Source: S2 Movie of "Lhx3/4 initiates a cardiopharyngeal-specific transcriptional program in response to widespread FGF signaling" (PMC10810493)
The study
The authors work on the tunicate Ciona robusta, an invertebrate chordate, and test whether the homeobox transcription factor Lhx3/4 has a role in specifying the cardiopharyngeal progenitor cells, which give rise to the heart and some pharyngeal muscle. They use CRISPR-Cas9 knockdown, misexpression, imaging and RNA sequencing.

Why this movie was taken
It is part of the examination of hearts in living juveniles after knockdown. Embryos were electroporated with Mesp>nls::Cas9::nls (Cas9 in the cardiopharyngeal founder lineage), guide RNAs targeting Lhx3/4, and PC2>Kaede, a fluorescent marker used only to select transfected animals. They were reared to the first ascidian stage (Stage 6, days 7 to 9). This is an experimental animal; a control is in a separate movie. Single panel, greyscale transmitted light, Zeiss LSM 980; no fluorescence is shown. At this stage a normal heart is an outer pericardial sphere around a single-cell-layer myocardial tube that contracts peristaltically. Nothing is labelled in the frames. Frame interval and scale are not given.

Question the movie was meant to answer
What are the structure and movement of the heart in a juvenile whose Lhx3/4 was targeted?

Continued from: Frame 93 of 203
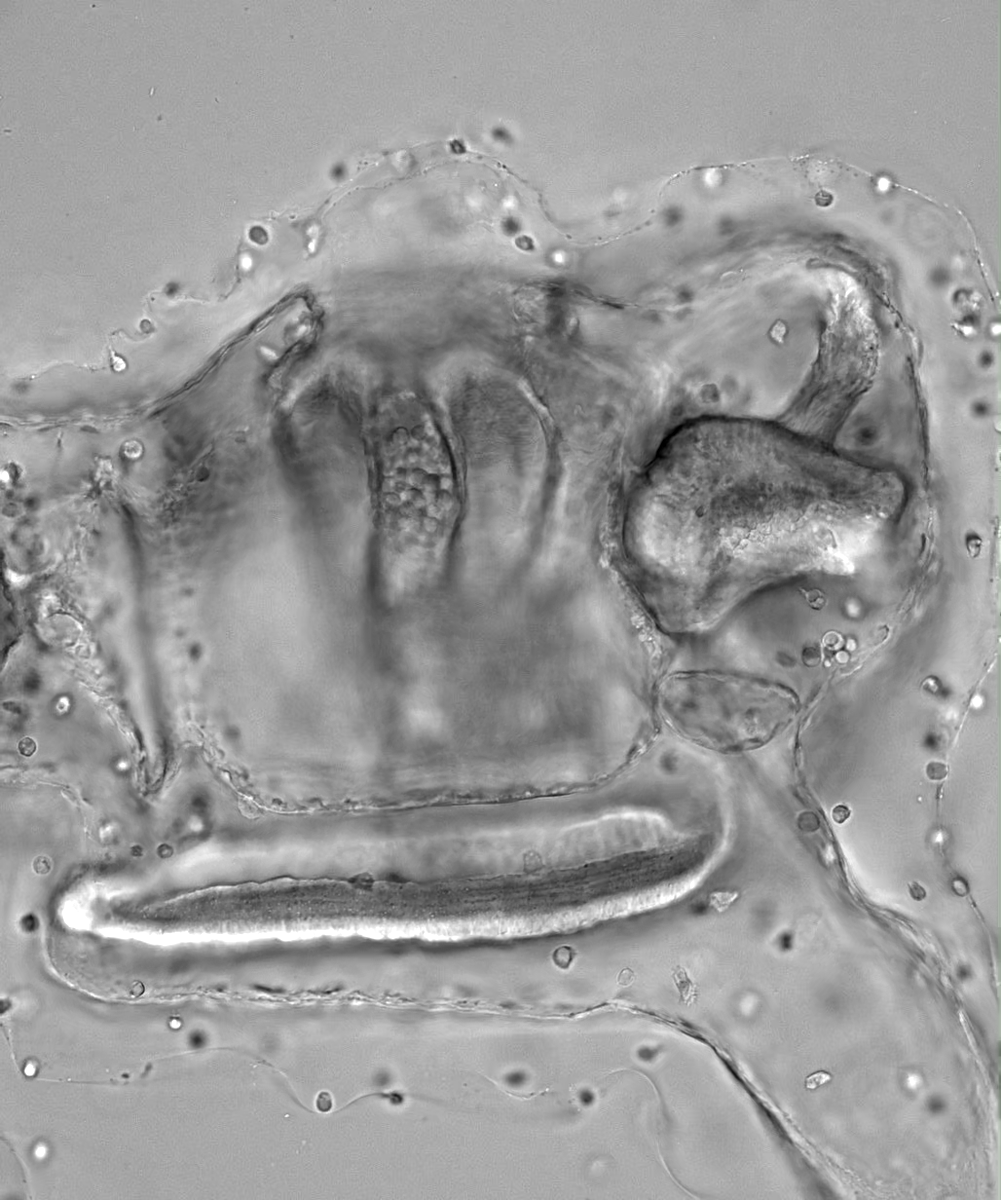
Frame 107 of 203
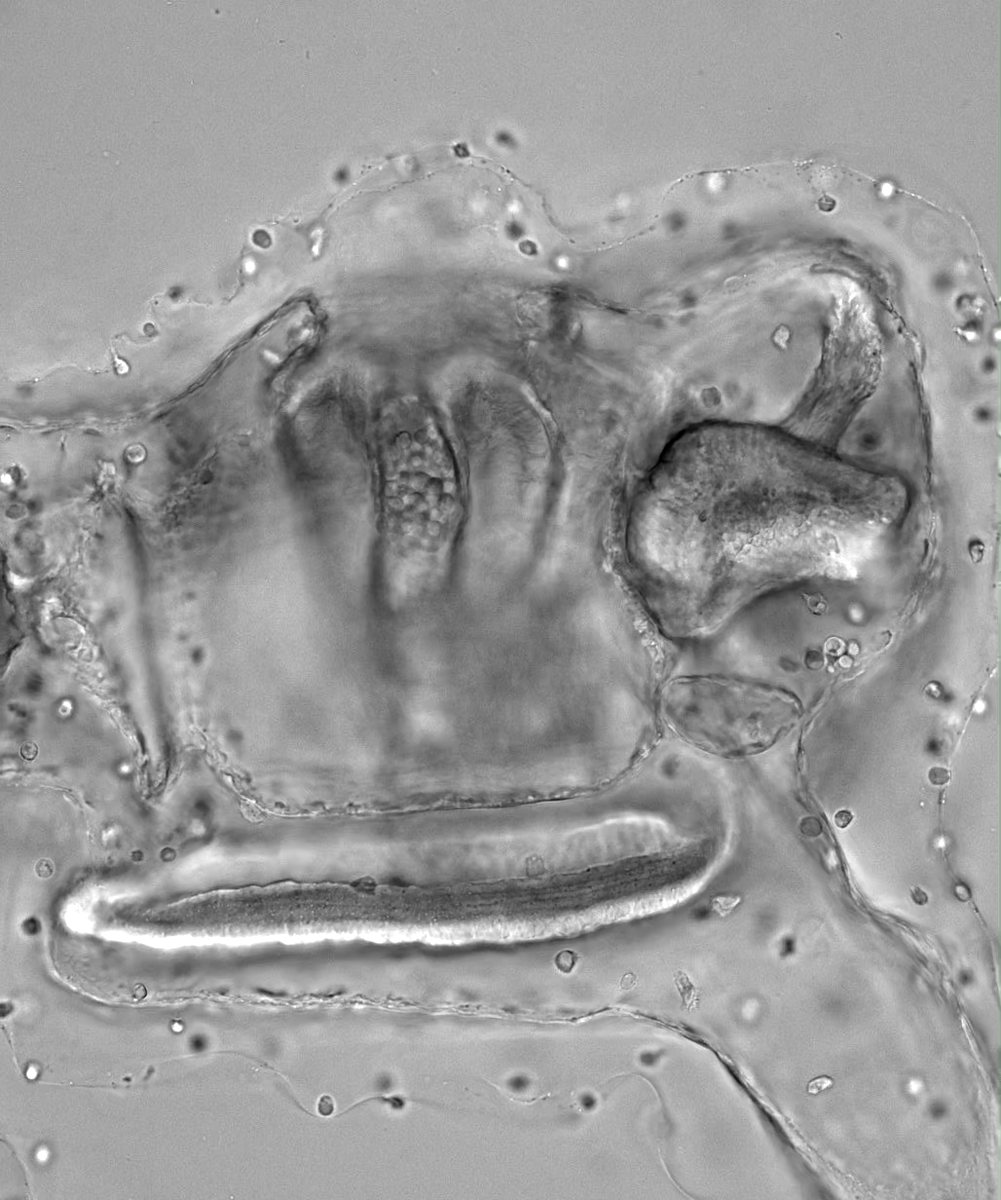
The juvenile rests almost unchanged here, and its heart again gives no sign of a coordinated beat. Gut, endostyle, tunic and stalk drift together by the same tiny amount, so neither siphon nor body-wall muscle appears to contract.

The presumed pericardium keeps its closed oval rim throughout. A passing contraction of an enclosed myocardial tube should rearrange the contents markedly, yet the faint strands and rounded bodies keep the same layout. The contents are therefore probably tethered to one another or to the wall, and their stillness argues against both freely jostling loose cells and continual twitching. No tube wall resolves in this plane.

The blood cells ventral to the stomach and those in the stalk hold their spacing, so no bulk flow is evident. The posterior gill slit stays hazy, consistent with cilia that continue to beat after the earlier pause.

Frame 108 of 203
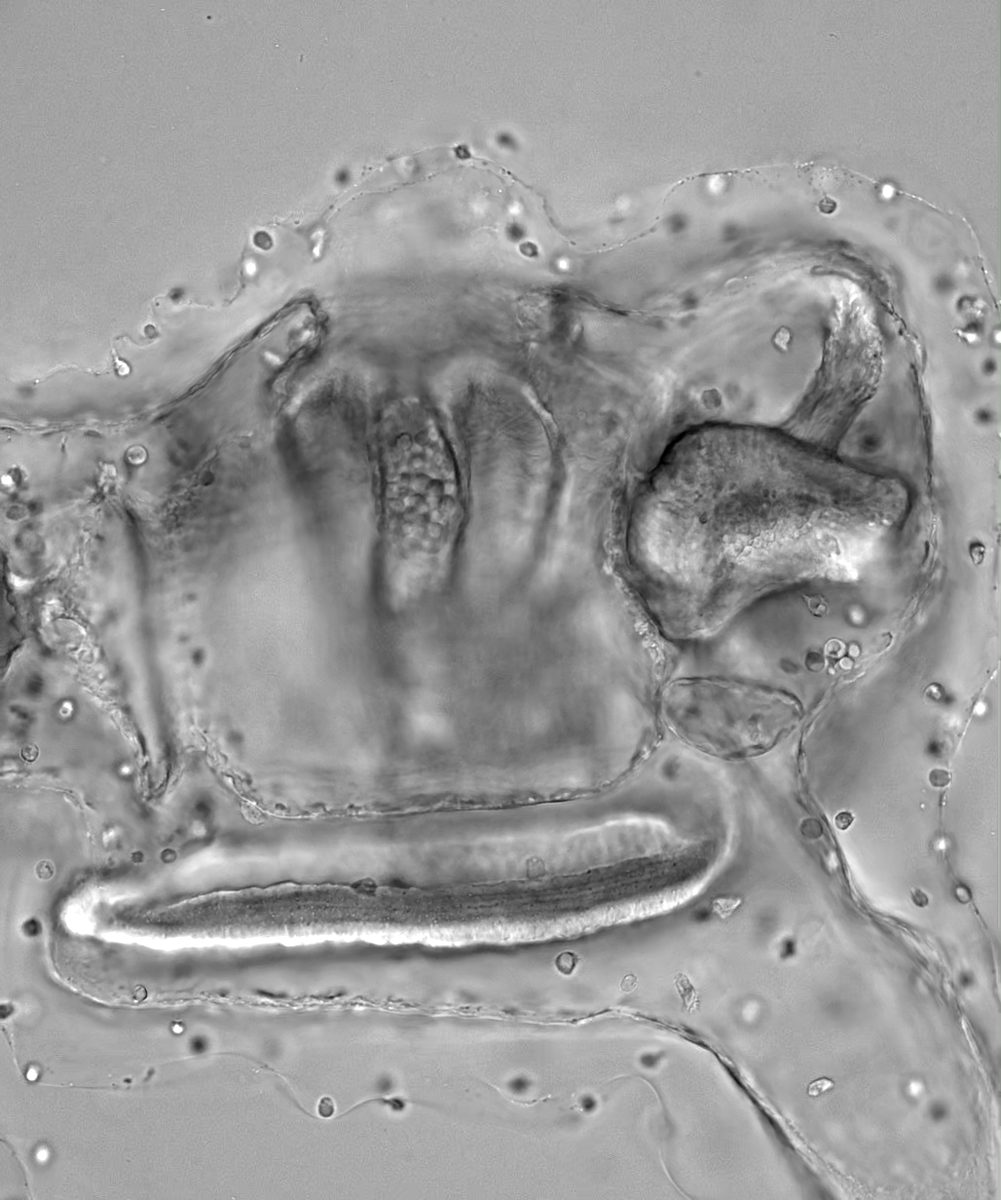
The juvenile does not visibly change across this single frame step. Gut, endostyle, pharyngeal wall, stalk and surrounding particles all shift together by a barely detectable amount, which is drift and not muscle contraction.

The presumed pericardium keeps its closed oval rim, and the faint strands and rounded bodies inside it hold the same layout, so no contraction is caught here and no myocardial tube wall resolves. The blood cells ventral to the stomach keep their cluster, giving no sign of pumped flow. One step is too short to add much: it fits the weak or absent beating suggested earlier, but a heart between beats would look the same. The posterior gill slit remains hazy, consistent with cilia that are still beating.

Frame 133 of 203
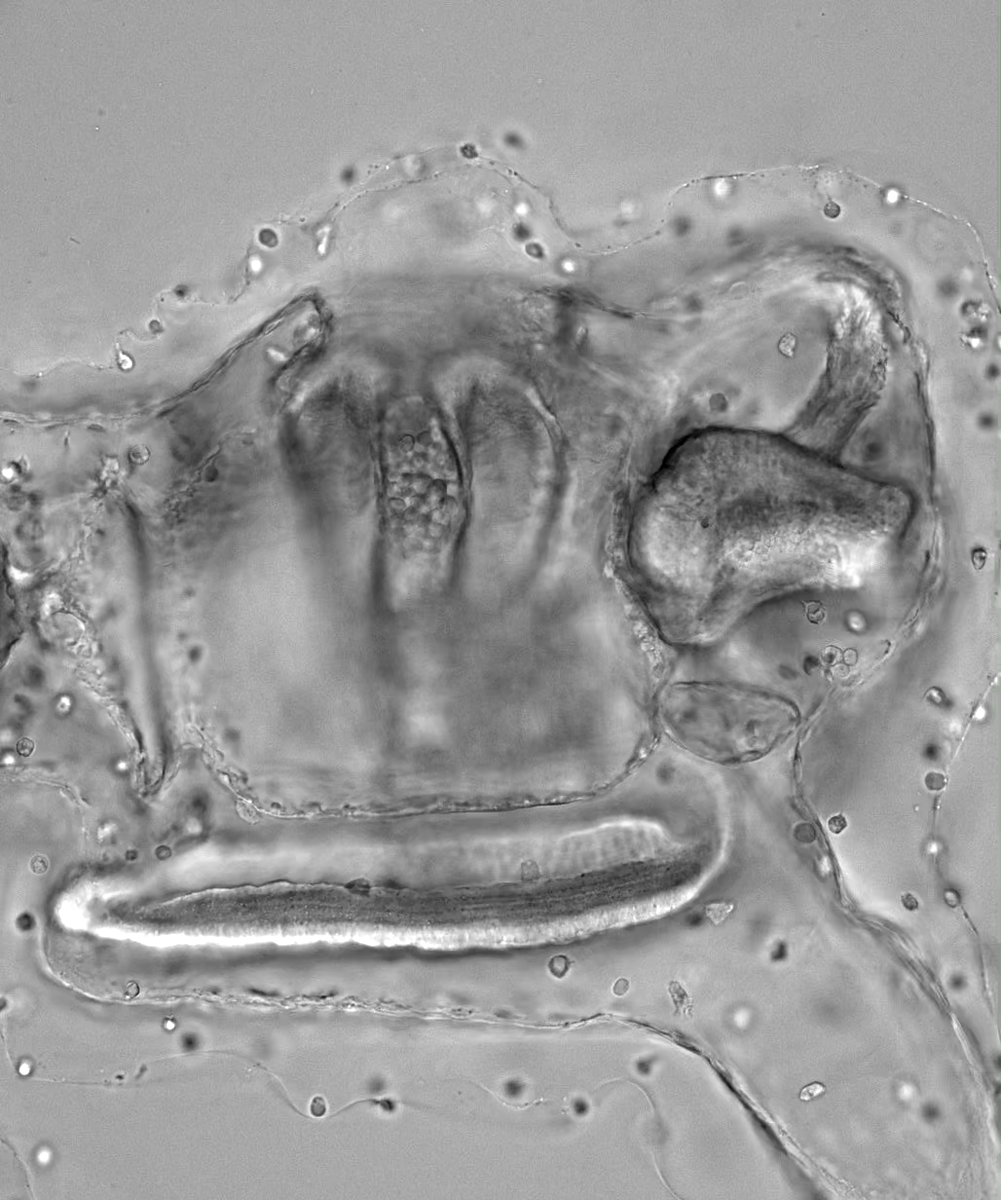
The juvenile rests for almost the whole interval and then leans slightly, by about one degree, in the last step alone. Stomach, endostyle and dorsal tunic turn together, while the siphon base keeps its folded shape, so muscle has not visibly squeezed anything yet, though this could be the start of an active movement.

Up to that step the presumed pericardium keeps its length, width and closed rim, and its strands and rounded, cell-like bodies keep their layout. Nothing advances from one end to the other and no myocardial tube resolves. In the last step its faint strands fade in places, but the stomach surface softens and pharyngeal cells change too, so the tilt through focus explains this without a beat.

The posterior gill slit keeps its shifting haze during the quiet stretch, consistent with beating cilia. Blood cells ventral to the stomach stay clustered with only slight loosening, and those by the anterior endostyle hold their spacing. This continued lack of bulk flow favours weak or absent pumping, although a long pause remains possible.

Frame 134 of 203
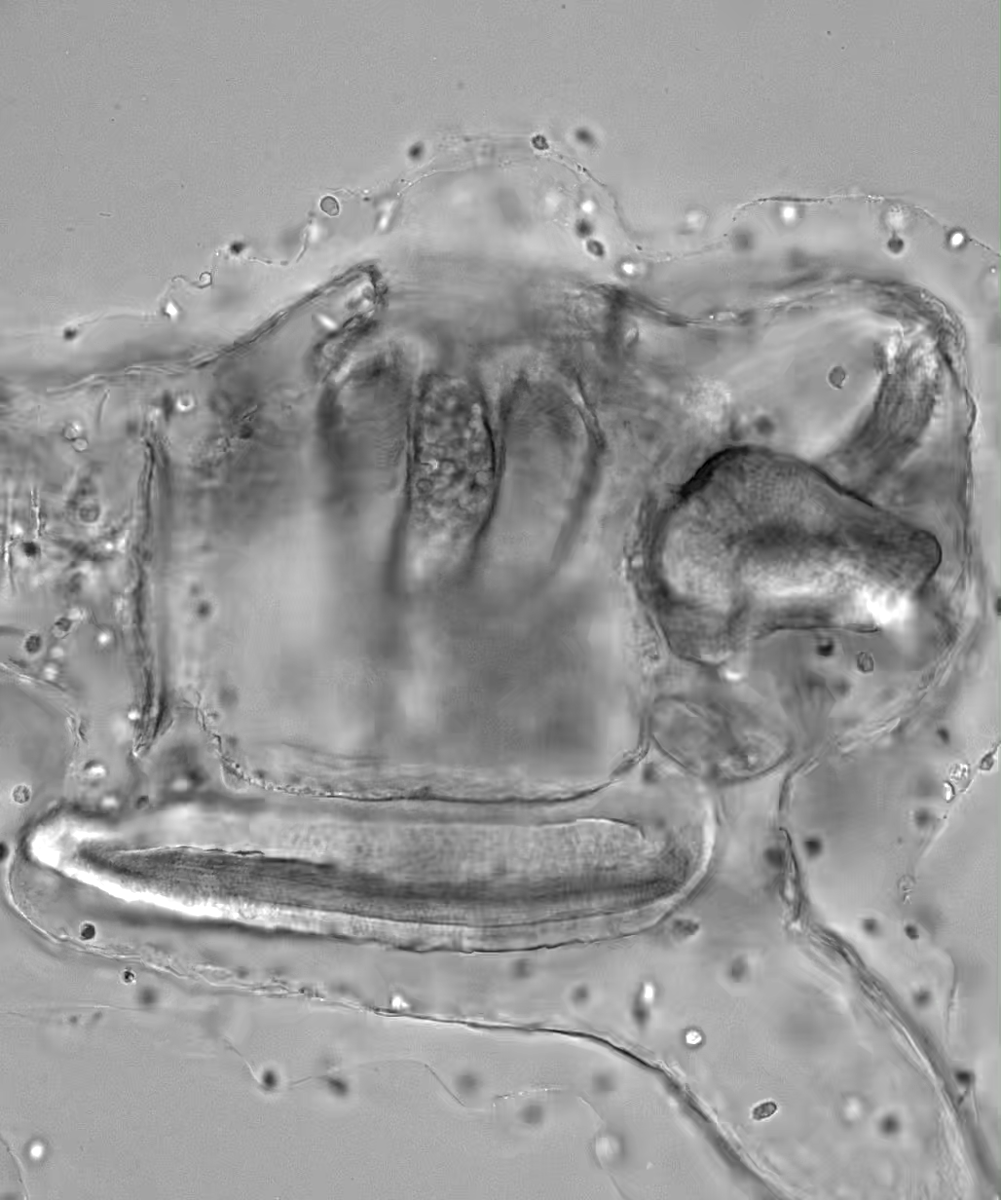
The juvenile contracts abruptly: its oral siphon base narrows and its body turns by 7 to 8 degrees within a single frame step. The dorsal side swings posteriorly and the anterior end of the endostyle rises. The walls of the siphon base draw together by about an eighth, the slanted anterior pharyngeal edge pulls straight, and parallel bands, probably circular muscle, replace the dark folded tissue at the siphon base. This resembles the quick withdrawal that ascidians make when disturbed, probably by siphon and body-wall muscle together; the trigger is not visible. Blood cells at the siphon base are scattered into a new arrangement by the squeeze.

The presumed pericardium turns with the gut at about the same size. A short curved strand now shows inside and the rim is fainter, but the stomach's lower margin and the pharyngeal cells also change appearance, so a new optical plane through the sac explains this better than a heartbeat. Even this altered view shows no clear myocardial tube. The blood-cell cluster ventral to the stomach is no longer recognisable; the cells probably left focus, so this is not evidence of pumped flow.

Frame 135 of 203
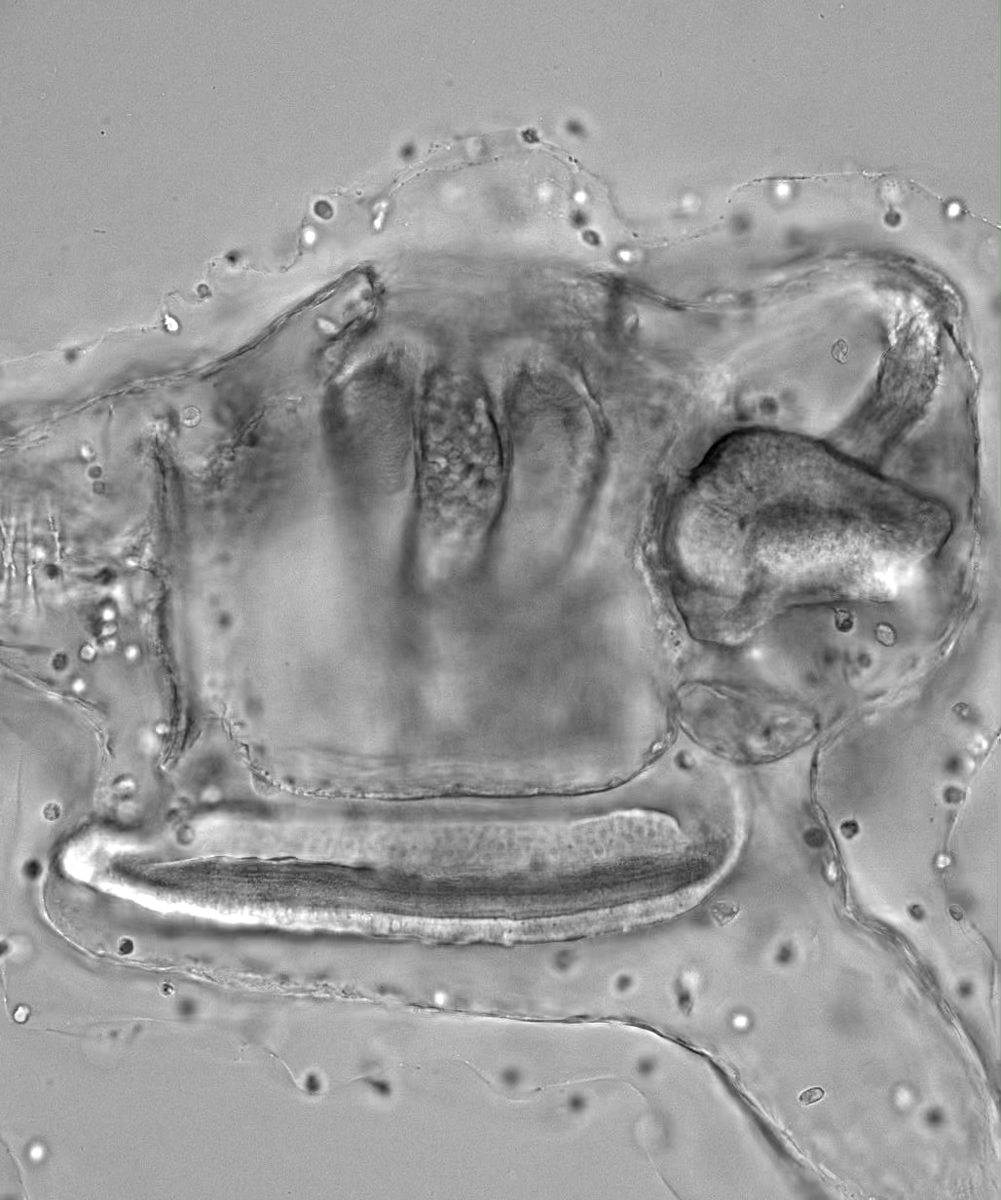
The juvenile's body starts to recover from its contraction while the oral siphon stays tight. The dorsal side swings back toward the oral end and the anterior endostyle dips, undoing 3 to 4 degrees of the turn, probably by elastic recoil of tunic and stalk as body-wall muscle lets go. The siphon base remains narrow, the banded, probably circular muscle still crosses it, and the anterior pharyngeal edge is still nearly straight, so siphon muscle has not relaxed yet. Blood cells at the siphon base take another arrangement.

The presumed pericardium turns with the gut. Its closed rim sharpens and its outline looks marginally flatter, but endostyle cells and blood cells beside the gut sharpen too, so a changed optical plane explains this better than a beat. Strands and patches inside still form no clear myocardial tube.

Several blood cells ventral to the stomach are distinct again. The two clearest keep their spacing and travel with the gut, which supports loss of focus earlier and gives no sign of pumped flow, although one step cannot exclude a resting heart.

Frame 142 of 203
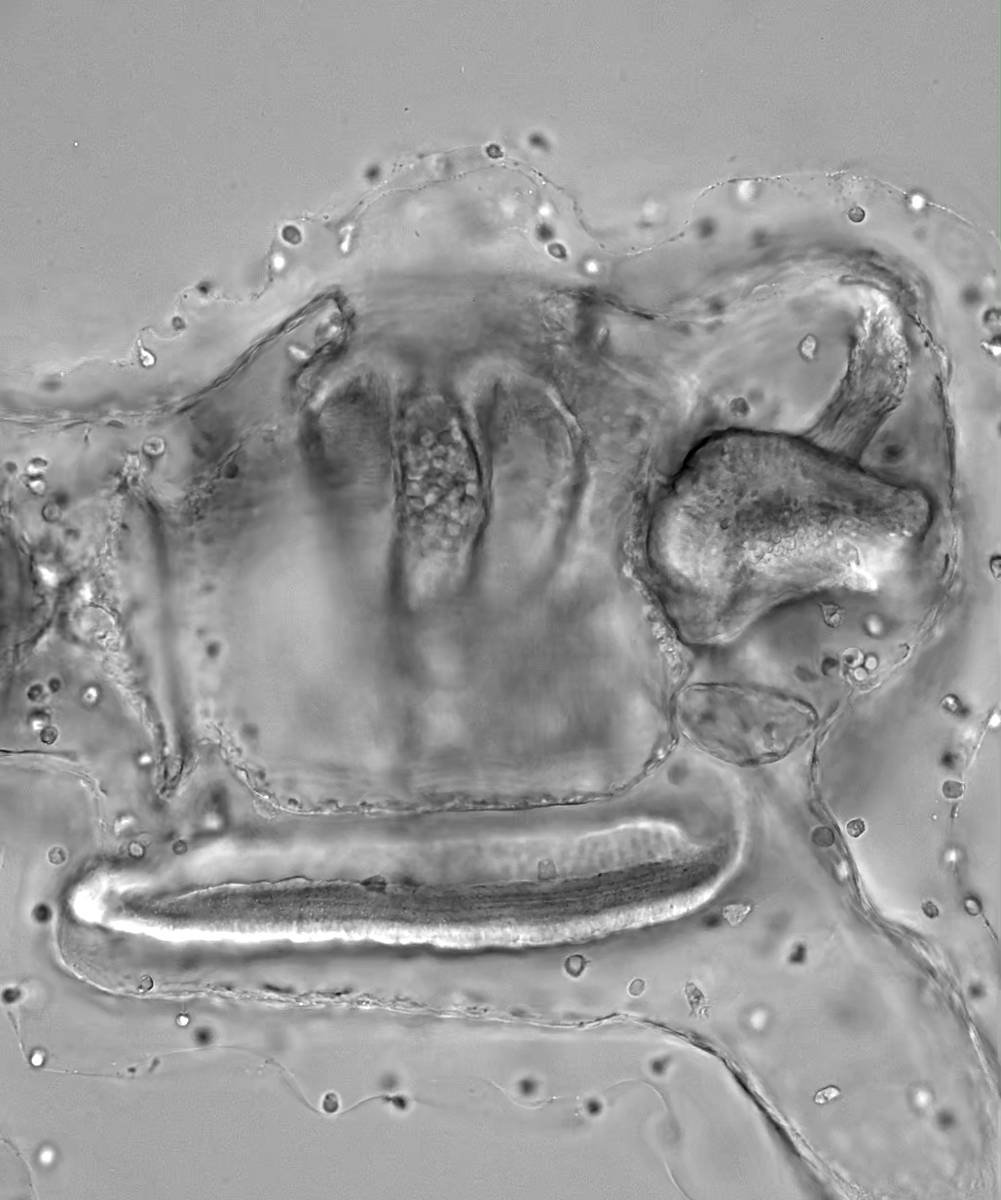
The oral siphon relaxes here, completing the recovery from the contraction. The walls of its base spread apart to within a few per cent of their separation before the jolt, the anterior pharyngeal edge slants again, and the crossing bands, likely circular and longitudinal muscle, give way over several frames to the dark, folded tissue seen at rest. The body turns back by another 3 to 4 degrees, ending within about a degree of its starting posture. The slow return after a sudden squeeze is what relaxing muscle and elastic tunic would give. In Ciona, oral siphon muscle is thought to come largely from a different lineage than the one edited here, so its activity says little about Lhx3/4.

Blood cells beside the anterior endostyle and around the siphon base move past one another, and those ventral to the stomach come back into focus in much the same cluster. The changing siphon and the body tilt explain this movement without a heartbeat.

The presumed pericardium keeps its closed oval outline. Its rounded bodies and faint strands return to the arrangement they had before the jolt, which supports a temporary change of optical plane. No travelling constriction or continuous myocardial tube appears.

